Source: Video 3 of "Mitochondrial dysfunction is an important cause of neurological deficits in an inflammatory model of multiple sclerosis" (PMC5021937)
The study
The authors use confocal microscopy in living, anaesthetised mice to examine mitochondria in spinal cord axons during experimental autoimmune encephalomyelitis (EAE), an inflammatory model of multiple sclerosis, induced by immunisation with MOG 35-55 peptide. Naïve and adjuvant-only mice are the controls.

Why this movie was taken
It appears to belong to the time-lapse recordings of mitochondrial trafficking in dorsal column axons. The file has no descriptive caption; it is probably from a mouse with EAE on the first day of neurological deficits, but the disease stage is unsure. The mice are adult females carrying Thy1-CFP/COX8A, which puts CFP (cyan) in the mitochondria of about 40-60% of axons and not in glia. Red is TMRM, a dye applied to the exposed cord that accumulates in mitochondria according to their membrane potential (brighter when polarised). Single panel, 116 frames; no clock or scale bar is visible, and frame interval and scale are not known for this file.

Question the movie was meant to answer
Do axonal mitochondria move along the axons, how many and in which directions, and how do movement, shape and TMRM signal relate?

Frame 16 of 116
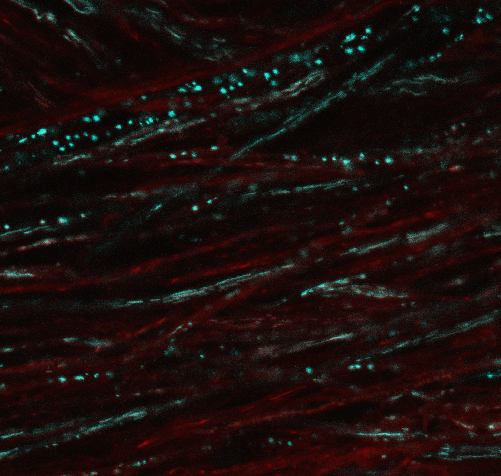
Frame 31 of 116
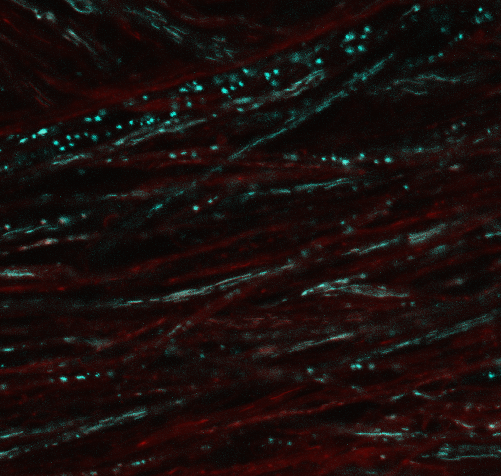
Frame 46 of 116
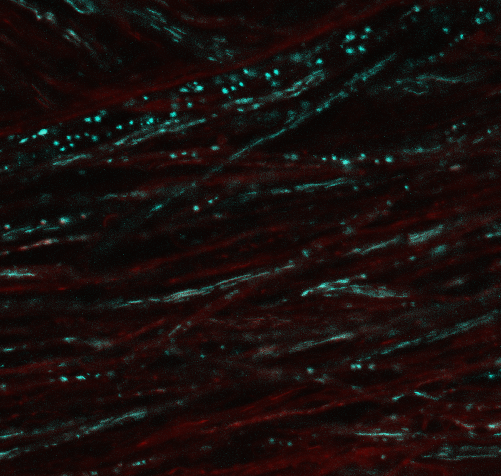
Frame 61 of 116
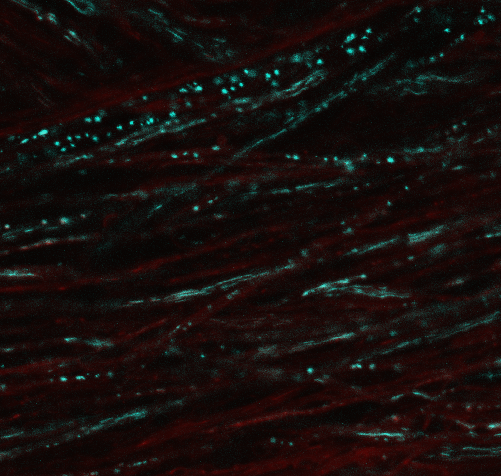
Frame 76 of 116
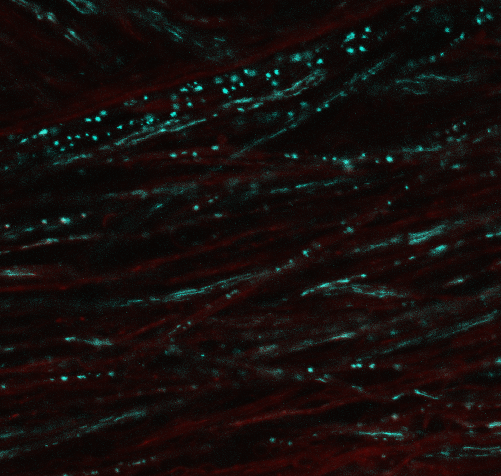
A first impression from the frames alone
Axons lose TMRM one after another while CFP and mitochondrial shape largely persist. Seen: TMRM falls early beside the wide axon, then to about a fifth by frame 61 in the descending axon, and steeply in the central bundle only after frame 61, while CFP-negative axons fall slowly and together. Inference: each axon may cross its own energy or calcium limit, on top of shared dye loss or bleaching. No matching fission or rounding is seen, so fragmentation is not an immediate result of lost potential here. Focus contributes to the central bundle's fall.

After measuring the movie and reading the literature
Axons lose mitochondrial dye signal at different times
In one recording of living mouse spinal cord, mitochondria along the same nerve fibre tended to lose their charge-sensing dye at similar times, one fibre region well before the others, but the imaging laser itself may be the trigger.

First, what is missing. Cause needs naive cord at equal light dose, interrupted illumination and a calcium or ATP readout; none exists in these files. This is one field in one animal, of unsure stage.

What is seen is that mitochondria lose TMRM at unequal times. I measured TMRM in CFP-marked mitochondria against local background, with CFP as focus reference. Of 17 regions polarised at the start, 13 lost more TMRM relative to CFP by frame 76 than the shared red decay; 4 did not. Where CFP stayed at 0.85 or above, 6 of 8 fell, and 2 did not. Mitochondria beside the wide axon fall first, to 0.60-0.64 by frame 31; four other focus-stable regions reach that level around frames 55-76. So there is one early place and a later group; 'one after another' is too strong. The central bundle falls late but loses CFP as well, and the descending axon is weak from the start.

Timing is shared along axons. Among 92 focus-stable CFP+ mitochondria, those within 50 px along an axis reach 60% within 12.2 frames of each other, against 28.3 by chance; pairs 20-50 px across are no more alike than chance. Other thresholds and normalisations agree. Against this, pairs only 8-20 px across are also somewhat alike, loss runs from top to bottom of the field, and in CFP-negative axons the along-axis advantage is small. Only 5 of 9 hand-drawn CFP+ groups are tight; the wavy axon splits into two clusters. Axons were not individually traced.

Two parts of the first reading weaken. CFP-negative axons do not fall together. Shape is unchanged in 4 of 6 strips; the descending and central axons become beaded as their CFP fades, so fission is open there.

The driver is untested. An energy or calcium limit has no readout, and the curves are gradual. TMRM illumination is a known source of mitochondrial ROS, and the same laboratory used laser scanning to damage axonal mitochondria. I favour light-driven loss with unequal tolerance, about 50%, over spontaneous EAE failure, about 25%. Naive TMRM fell no more than CFP, but dose and focus are unmatched and only five mitochondria qualify.

The paper reports depolarisation by stage; I found no within-recording curve and no mention of bleaching. Asynchronous axons with TMRM loss before fragmentation are known in culture. This is a new case of a known kind, with a strong imaging rival.

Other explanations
(1) Ongoing EAE depolarisation, each axon failing at its own energetic/calcium limit, no light needed: about 25%. For: one wide axon is already TMRM-negative with round mitochondria at frame 1; loss is earlier toward the top of the field (rho 0.42); naive CFP-region TMRM 39.6 to 33.0 while CFP goes 122 to 90, versus main 20.2 to 10.5 by frame 81 with CFP 68 to 57.5. Against: stage unsure, one field, no calcium or ATP readout, no threshold in the curves, and many axons failing in one short recording (about 230 s if 1.97 s/frame applies - inference) would be a coincidence. (2) Focus/depth change as main cause: about 10%. It contributes to the central, descending, bottom-left, left A and y=200 traces (final CFP 0.36, 0.54, 0.26, 0.47, 0.17), not to regions with CFP near 1; unequal focal planes of the two channels remain possible. (3) Bleaching or washout that varies across the field: about 10%. It fits the shared smooth decay to 0.68 and could make the top-to-bottom gradient and the likeness of near neighbours; it does not readily explain delay, fall and plateau. (4) Axonal plasma-membrane depolarisation drawing dye out: about 5%; the near-mitochondrial ring tracks distant background, though out-of-focus light limits this.

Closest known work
Nearest: PMC6160719 (opened as passages; same laboratory, saphenous nerve in neuritis): TMRM/CFP axonal mitochondria in vivo, depolarised and fragmented by inflammation or by deliberate laser phototoxicity, with differences by axon calibre in transport block. LEFT AS NEW: only the within-recording timing, unequal between axon regions and alike along axons, in one spinal cord field; no staggered loss curves in the passages read. PMC5021937 (source, opened): same preparation and labels, depolarisation by stage; no live time course found. PMC8612704 (opened as passages; cultured sensory neurons): timing varies from axon to axon after axotomy while each follows an ordered sequence, TMRM falling before calcium influx and fragmentation; same principle, but over hours in vitro. PMC4244163 (opened as passages; myotubes): TMRM illumination causes reversible mPTP flicker; the 20-25% decay was bleaching, not lasting depolarisation. PMC9146742 (opened as passages): model of TMRM photon stress in cardiomyocytes with transition to permanent pore opening. PMC4551771 (opened, keyword search only, no match): inflammation and axonal mitochondria in slices.

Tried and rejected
First pair test had axes swapped; redone with explicit gradients and checked angles. The hand-drawn group test (eta2 0.81) used groups chosen after viewing and is only supporting; 4 of 9 CFP+ groups are not tight. Start brightness as cause of timing in CFP+ mitochondria: not supported (rho -0.12); in CFP-negative ones a weak relation (rho -0.22, p=0.014; brighter falls earlier), which mildly favours light. Transient rise of dye in surrounding axoplasm: not seen. Per-mitochondrion naive comparison: only 5 focus-stable CFP+ mitochondria (0 of 5 below 0.6, versus 50 of 83), too few to conclude. Naive TMRM is not constant either: all CFP+ fall to a median 0.68 at frame 41 with CFP at 0.60, then 0.87 with CFP 0.72 at frame 76; frame jump and 2-3 px shift near frame 47. Threshold-like steps: not shown.

